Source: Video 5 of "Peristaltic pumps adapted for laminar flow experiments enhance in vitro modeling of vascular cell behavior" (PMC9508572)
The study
The authors adapt a commercial peristaltic pump, with or without home-made pulse dampeners, to expose cultured endothelial cells to laminar or pulsatile flow, and follow cell shape, orientation and movement.

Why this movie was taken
It is the pulsatile condition, with the pump used as purchased, without dampeners, at constant pump speed; a companion movie shows the condition with dampeners. Human umbilical vein endothelial cells (HUVECs) were grown on a gelatin-coated channel slide (2.5 × 10^5 cells per slide) and kept in a stage-top incubator. Stated flow is 12 to 15 dyn/cm2 at 60 RPM, reached by stepwise increases at the start. Single panel, bright field, 10× objective, no fluorescent marker. One image every 20 min for 24 h (73 images), played at 5 per second; the file holds more frames than this, so some are repeated or blended. Scale bar 275 µm. Flow direction is not stated for this movie; other figures and videos in the paper use left to right. The tiny label at top left is unreadable.

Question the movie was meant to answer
How do the shape, orientation and movement of the cells behave over 24 h of pulsatile flow?

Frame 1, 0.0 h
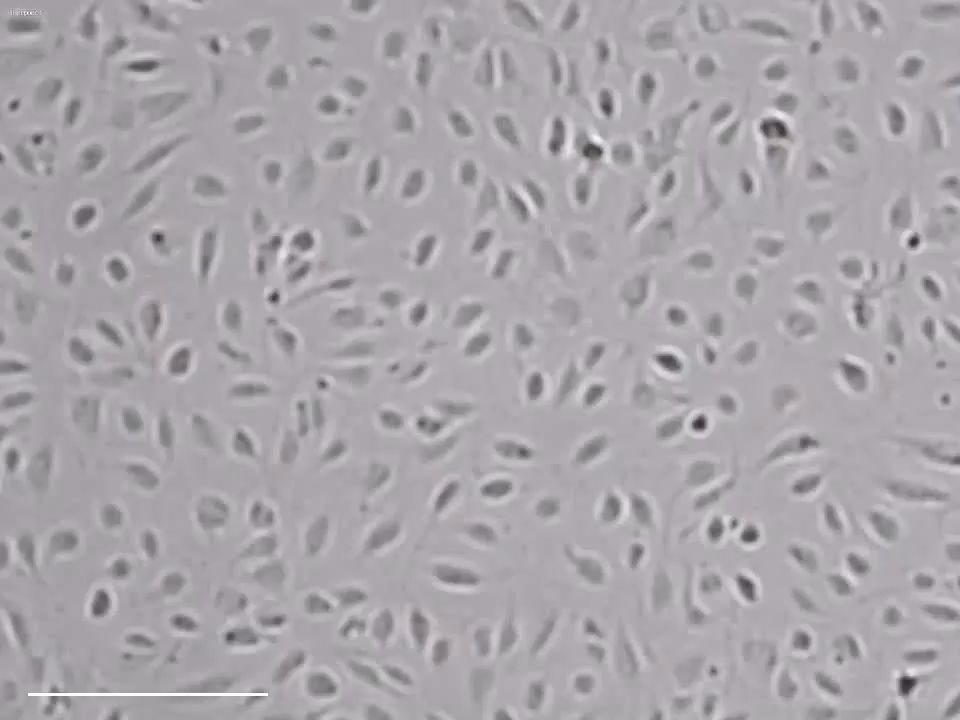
These are human umbilical vein endothelial cells, spread on gelatin as a single layer like the one that lines a vessel. Known from other work, such cells sense the drag of flow at their surface and junctions, through the glycocalyx, ion channels such as Piezo1, and the PECAM-1, VE-cadherin and VEGFR2 complex. Integrins and Rho-family GTPases then help reorganise actin and adhesions, so that over many hours under sustained laminar shear the cells usually elongate and align with flow. The undampened pump adds a rapid force ripple to the mean shear. Images 20 min apart cannot resolve single pulses, only the cells' cumulative response.

At the start the layer looks like a static culture, with no shared axis. Most cells show a short oval body, probably the thick nuclear region, while the thin surrounding cytoplasm nearly vanishes in bright field. The cells therefore probably cover more of the gelatin than they seem to, although confluence cannot be confirmed. Scattered spindle-shaped cells point in different directions, so each cell's polarity seems set locally. A few compact, dark, bright-rimmed cells are rounded up and could be dividing, dying or loosely attached; later frames may separate these. Migration cannot be judged from one frame.

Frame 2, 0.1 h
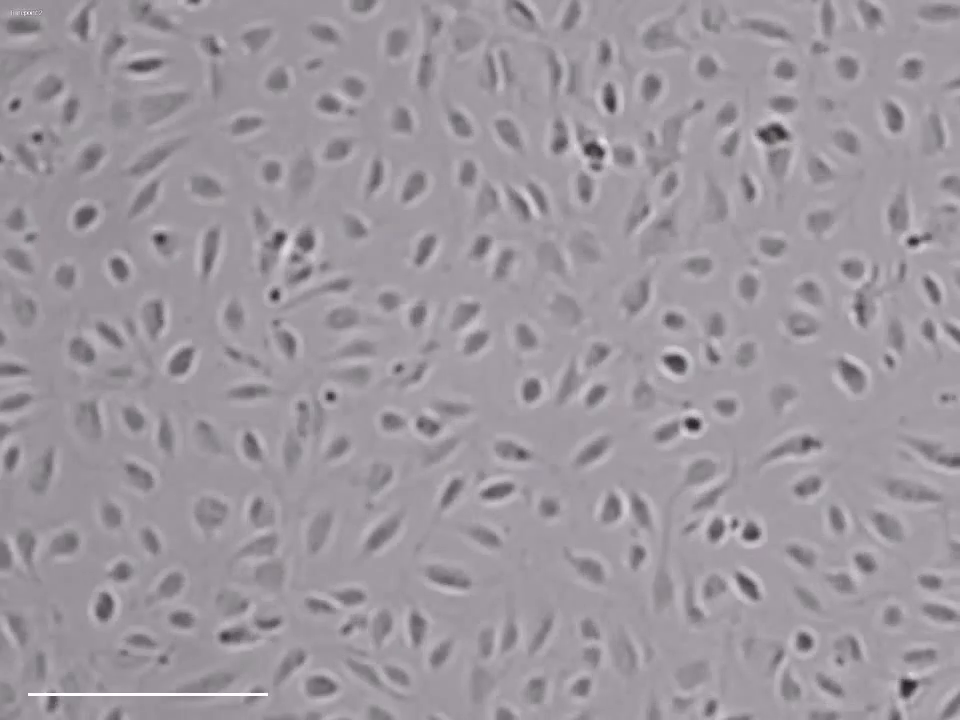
The layer is holding its place while individual cells remodel locally, with no coordinated answer to flow yet. Almost every cell can be matched to its earlier position, with small displacements in mixed directions, so adhesions are holding and no net drift or shared axis shows. Since images were taken 20 min apart, this is probably one real step, despite the 0.1 h label.

Shape changes differ between neighbours. In the lower right, a pale cell now shows a long thin process reaching toward a cell above it, while a slender cell in the upper right has broadened. A bright-rimmed cell right of centre has become rounder. This probably reflects ordinary actin protrusion and contraction. Known from other work, calcium and kinase signals follow flow onset within seconds to minutes, but alignment takes hours.

The dark compact bodies in the upper right changed outline without dividing visibly or washing away, so their fate remains open.

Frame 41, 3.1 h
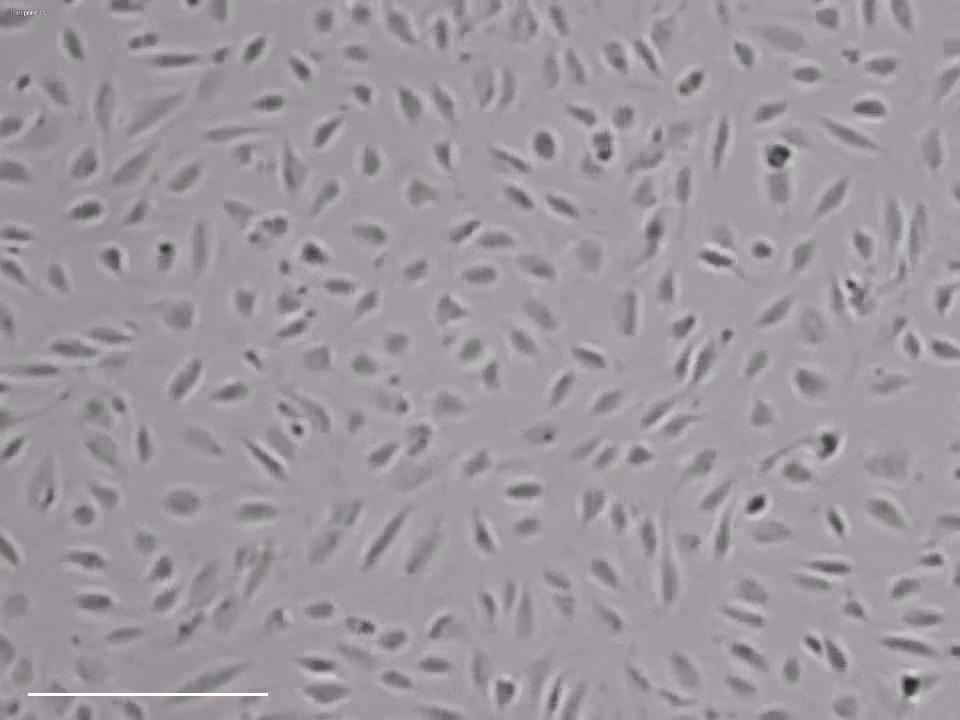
The monolayer has moved from small local remodelling to active rearrangement: many cells have changed neighbours, narrowed and turned within 3 h. They still lack a shared axis. Small groups now lie parallel, such as the oblique spindles below the centre, while groups elsewhere point differently. Neighbours are probably coordinating through contact and crowding, with flow adding to actin and adhesion turnover; without a static control, flow's share is unknown.

At least one cell is dividing under flow. Right of centre, an oval cell rounded into a bright-rimmed sphere by about 1.1 h, stayed round at 1.6 h, became two-lobed between about 1.7 and 2.0 h, and by 2.6 h two small, pale cells lay side by side in its place. This is the sequence of mitotic rounding, cytokinesis and daughter respreading. Other rounding has a different outcome: a bright-rimmed cell above it spread again into a spindle without dividing. A small dark body nearby disappeared, perhaps dead material washed away, while the upper-right one persists on its neighbour.

A cell farther right drew out a long curved process, then shortened it, consistent with a trailing tail retracting during migration.

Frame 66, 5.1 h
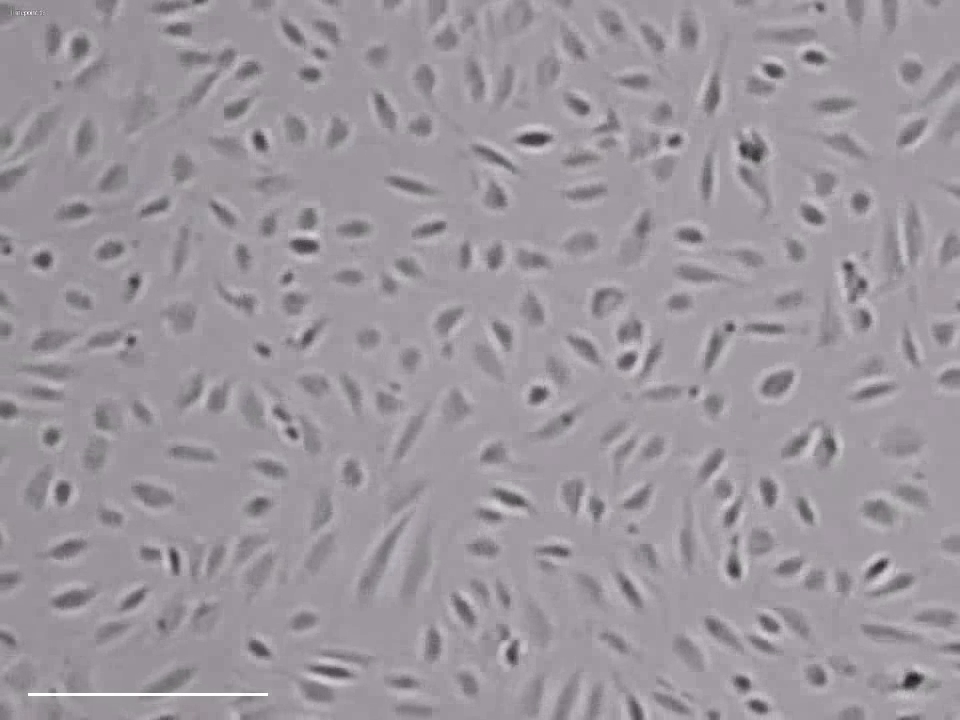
The monolayer is still rearranging, but 2 h more pulsatile flow has not given it a common axis. Alignment remains local: the oblique spindles below the centre have lengthened and stay parallel, while neighbouring patches point elsewhere. Contact guidance between neighbours probably shapes these patches; any flow cue is not yet dominant.

Cells also change shape in opposite ways. Right of centre, an oblique oval cell narrowed and turned into a spindle by about 4.8 h, while a narrow cell nearby broadened into a rounded, curved form. Cells moved by up to roughly 40 µm in mixed directions while some debris stayed put, so this is migration rather than stage drift.

Two bright-rimmed cells rounded by 3.8 h and have not visibly divided; pre-mitotic rounding or partial detachment both fit. The dark body in the upper right travels with its host, which has drawn out a tapered tail, so it is probably attached debris or a dying cell being carried.

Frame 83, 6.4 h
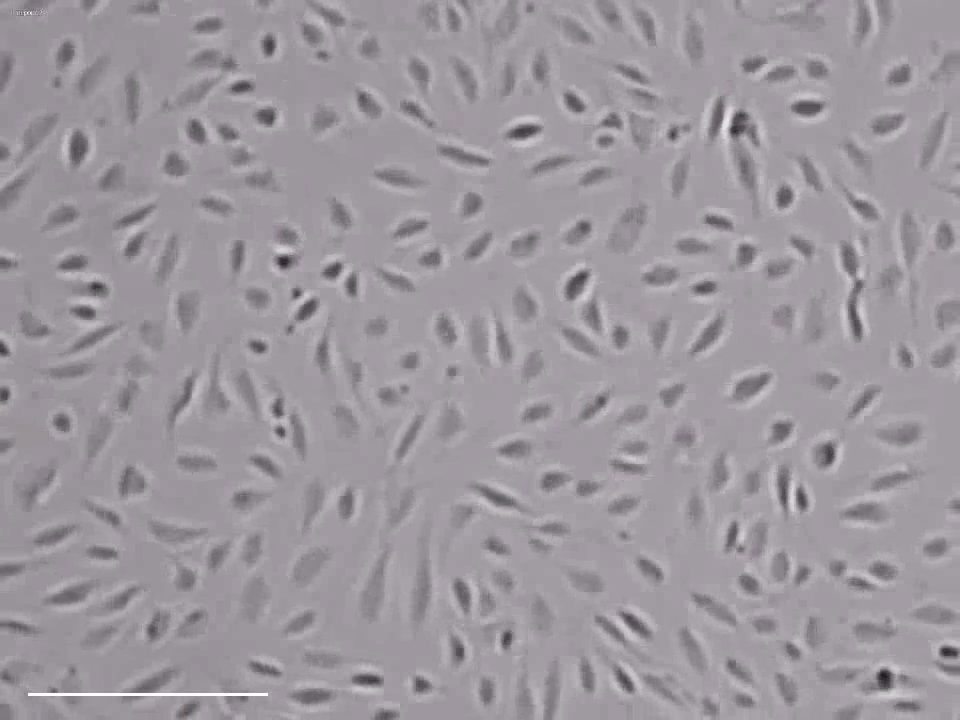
The monolayer is still remodelling cell by cell, and more than 6 h of pulsatile flow has not given it a common axis. Movement, however, begins to look biased: about half the tracked cells went leftward and a quarter rightward, a mean shift of only 5 µm, larger in the upper part of the field. The parallel spindles below the centre turned together from oblique to steeper, so patch orientation is still changeable. If flow runs left to right, as elsewhere in the paper, they now lie nearly across it. That speaks against ordinary alignment with flow, although flow could also favour a transverse axis.

At the far right, a dark clump lies over a ragged patch of debris that has kept its place since the start. By 6.2 h two slender cells lay end to end across it. The lower one was already there as a compact cell at 5.2 h, so this is probably elongation of neighbours rather than division. Left of centre, a compact dark cell broke into a beaded cluster by 5.8 h, then shrank to one dark body beside a paler cell; apoptotic fragmentation is likely.

Right of centre, a crescent-shaped cell contracted into a dense oval, while a compact round neighbour flattened again, showing reversible rounding. The upper-right host lengthened while still carrying its dark body.

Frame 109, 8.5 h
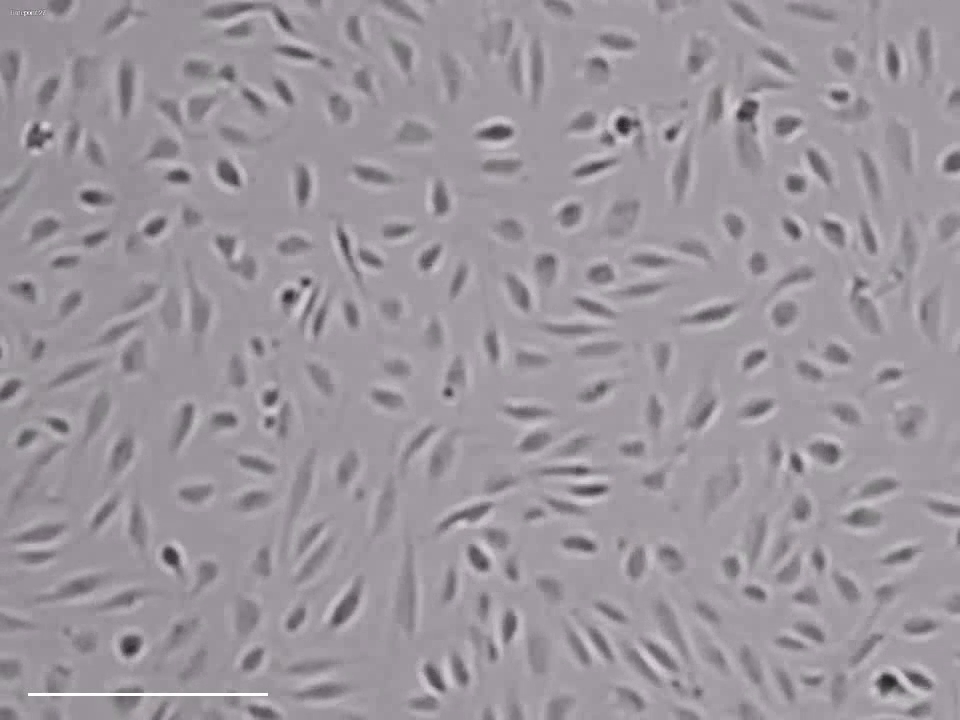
The endothelial cells have begun a weak net migration to the left while their axes stay mixed. Over these 2 h the mean shift was about 11 µm, with 57% of tracked cells moving left and 21% right; the debris patch at the far right kept its place, so this is not stage drift. It would be upstream if flow runs left to right, as suspended particles do in the study's recording of undampened flow over HUVECs. Other work finds that HUVECs under high shear polarise against the flow (PMC3798183).

The first sizeable patch of near-horizontal spindles has formed right of centre, after several oval or oblique cells there lengthened and turned by 8.2 h, although a long spindle at its edge swung through horizontal and kept rotating. Contact guidance among crowded neighbours explains this as well as early alignment would, especially as cells below the centre remain steep and those at the lower right oblique. The upper-right host shortened its tail by 8.5 h, so its elongation was reversible.

At the upper left, a cell rounded by about 7.1 h, became two-lobed by 7.5 h and gave two small, pale bodies by 7.8 h, which elongated side by side: a completed division. A separate ragged dark body came in beside them by 8.2 h and is probably dying or dead. At the far right, the end-to-end pair moved apart, exposing the debris between them.

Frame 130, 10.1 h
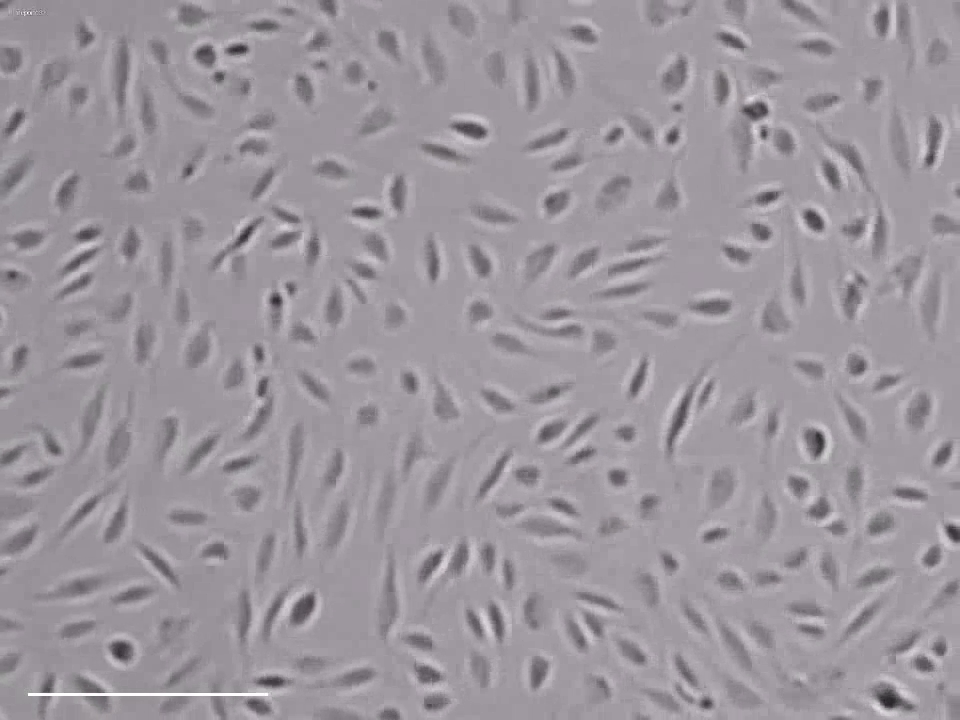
The leftward migration is strengthening while the near-horizontal patch loses coherence, so movement is finding a direction before the cells share an axis. Tracked cells shifted about 12 µm left on average, three times as many going left as right, and the upper cells went farther. Within the patch, the upper spindles remain roughly parallel but are tilting, while the lower group has become shorter, more oblique cells. A long spindle at its lower-left edge shortened and turned by 9.6 h to join a row of steep neighbours. To the right, cells formed a steep, closely paired spindle bundle. Below and left of centre, steep spindles still dominate. Local contacts and crowding thus probably still set orientation, although flow may be speeding turnover.

Cell contacts are also transient: upper left of centre, slender cells linked end to end by 9.3 h had separated by 9.9 h, probably through adhesion release and tail contraction.

A dark spherical body in the upper right vanished between 9.0 and 9.3 h, consistent with dead material detaching. Right of centre, an oval cell rounded up by 9.9 h, so mitosis or weakened adhesion is possible. The cell at the lower left that rounded by about 8.3 h is still undivided, making ordinary brief mitosis less likely there.

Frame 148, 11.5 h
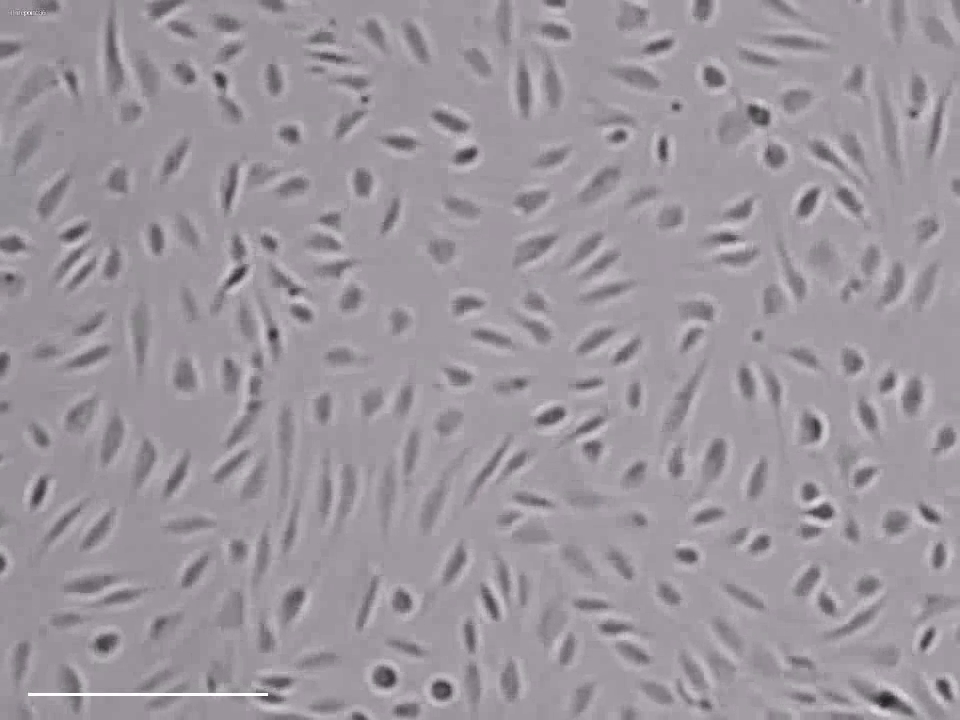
The cells are drifting left as a population while sliding past one another locally. The mean shift was about 11 µm in 1.3 h, with 68% of tracked cells going left and 15% right, and the fixed debris at the far right rules out stage drift. Orientation has barely followed: there is only a faint excess of cells tilted from lower left to upper right.

In the steep bundle right of centre, the smaller spindle travelled along its longer partner, emerged beyond its lower end by 11.3 h and pulled clear, about 80 µm in total, while the partner paled and broadened. The bundle was therefore a passing encounter, probably with the long cell acting as a contact guide. The former near-horizontal patch is now mostly oblique, which weakens any reading of it as early alignment with flow. Below and left of centre, the steep spindles persist as a row of long parallel cells, so local order can be stable without following the left-right direction.

Near the bottom, two cells had rounded by 10.8 h and a third by 11.3 h. Pre-mitotic rounding is plausible, but none has visibly divided. At the far right, a pale, flattened cell has moved off the debris patch, leaving its beaded fragments exposed.

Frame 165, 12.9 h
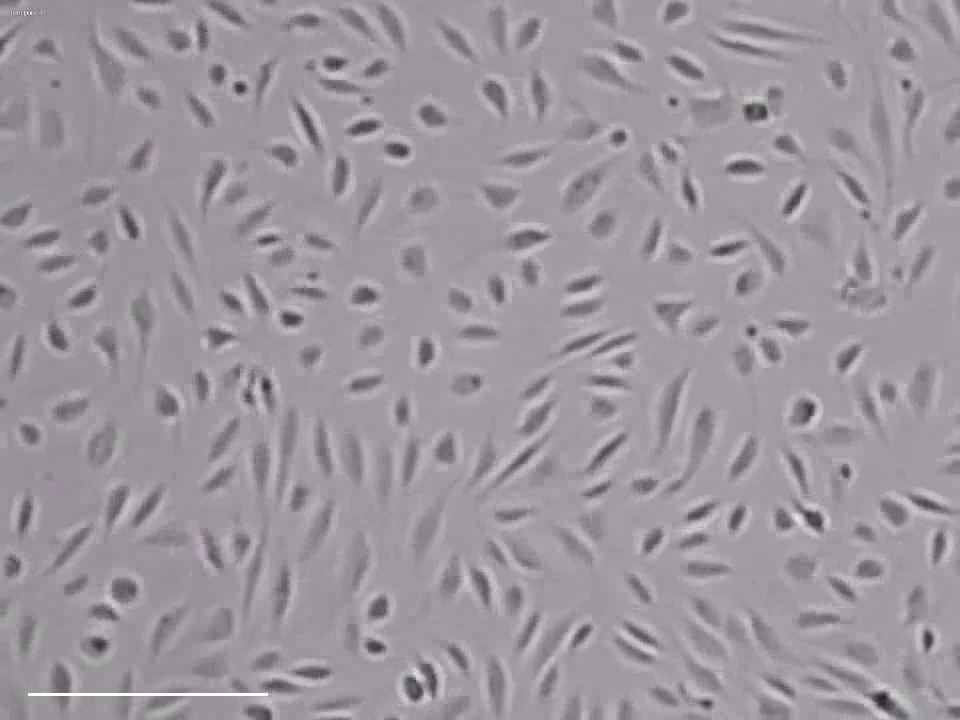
The cells keep moving left together, about 15 µm on average in 1.3 h and some 23 µm in the upper part of the field, while nearly 13 h of pulsatile flow has still not given the layer a common axis. They keep trading local partners as they go. Right of centre, an oval cell drew out a curved tail by 12.2 h and moved up beside the long spindle, forming a new steep pair just after the previous one parted. To their left, cells lengthened into a tilted stream, while the steep row below the centre persists. Neighbour guidance thus probably sets orientation, even as a wider cue biases travel. Left of centre, a dense chain of dark cells loosened.

The rounded cells near the bottom show how easily encounters mimic division. Two drew together from about 65 µm apart and now touch, one already lengthening; alone, this frame could pass for cytokinesis, but they began as separate cells. Beside the third, the second body is a slender cell that was already its neighbour, so no division is shown there either.

At the far right, cells have moved onto the fixed debris patch, and together they make a ragged arc; nothing there requires a new death.

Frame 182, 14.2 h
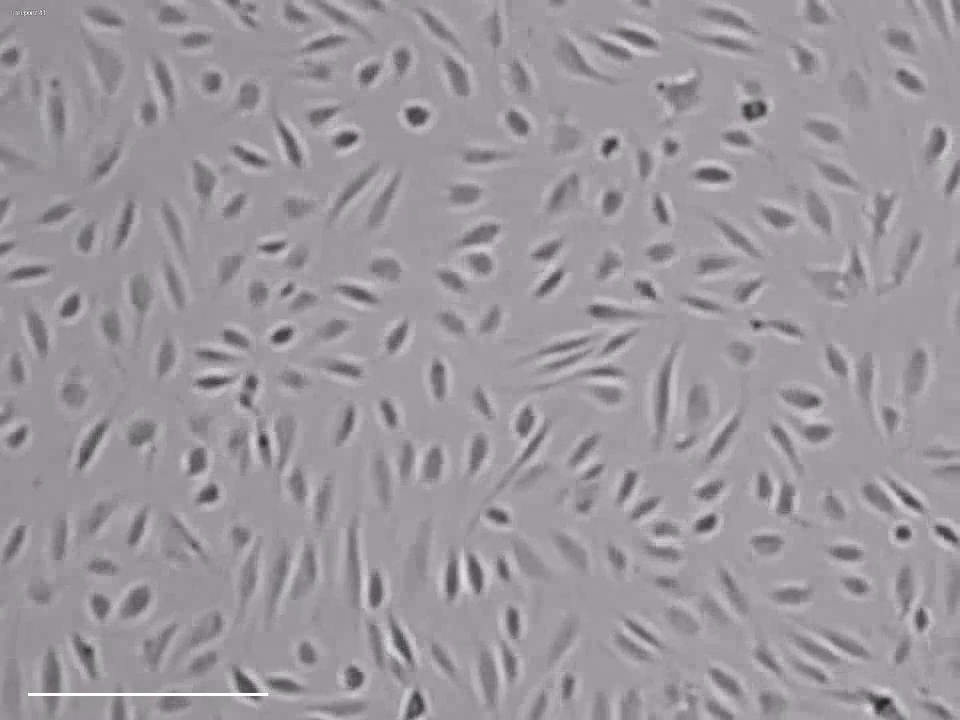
The endothelial cells continue their leftward migration, about 15 µm on average in this interval, and reorganise by pairing with neighbours; 14 h of pulsatile flow has still set no common axis. Left of centre in the upper half, a pale oval cell moved against a slender one by 13.3 h, then stretched alongside it into an oblique parallel pair by 14.2 h. This sequence favours contact guidance. Right of centre, the tilted stream has lengthened and lies flatter, but the steep cells below the centre persist and some at that row's upper edge have shortened, so any cue aligning cells left to right remains local at most. The cells can evidently share a direction of travel while their long axes still differ.

Rounding is again reversible. The bright-rimmed cell at the right respread into an oval by 13.5 h; the cell now below it probably was already there, so this is not clear division. Near the top, another cell rounded by 14.0 h, with its fate open.

At the far right, a pale, spread cell and slender neighbours now lie across the fixed debris. Their changing overlap explains the changing outline of that spot better than a cell breaking down.

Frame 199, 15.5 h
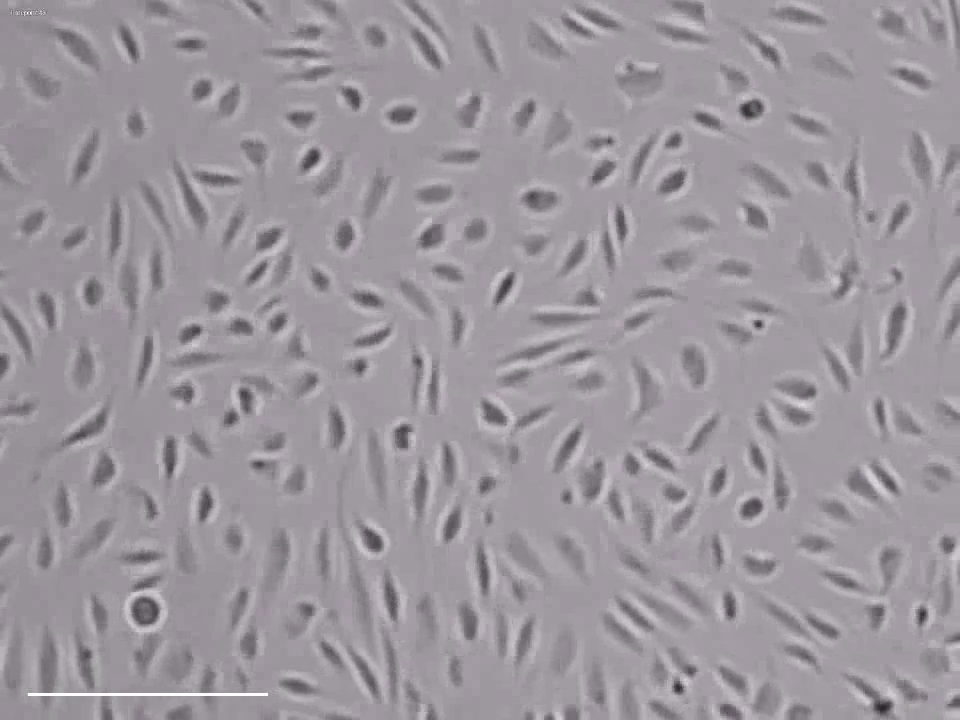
The endothelial cells are still migrating left, about 17 µm on average in 1.3 h and most strongly in the upper half, and a weak field-wide preference for steep axes is now appearing. The near-horizontal stream right of centre is the exception rather than the trend. If flow runs left to right, the layer is beginning to lean across it. HUVECs given physiological VEGF-A under high shear align across the flow while polarising against it in other work (PMC7960671); whether that operates here is a guess.

Local pairs keep breaking and reforming. Right of centre, the steep pair disbanded: the long spindle shortened into a broad crescent, while its pale partner lost its curved tail and rounded into an oval. Just above, two other cells converged into a new steep pair by 15.5 h. Below the stream, an oblique spindle lost its long tail by 14.9 h and then turned flatter, probably through rear adhesion release and actomyosin contraction.

At the lower left, an oval cell swelled in outline by 14.7 h and became a bright-rimmed sphere by 14.9 h, still undivided at 15.5 h; mitotic rounding is plausible. The rounded cell near the top respread without visible division. At the far right, small fragments and a curled remnant beside the pale cell belong to the fixed debris.

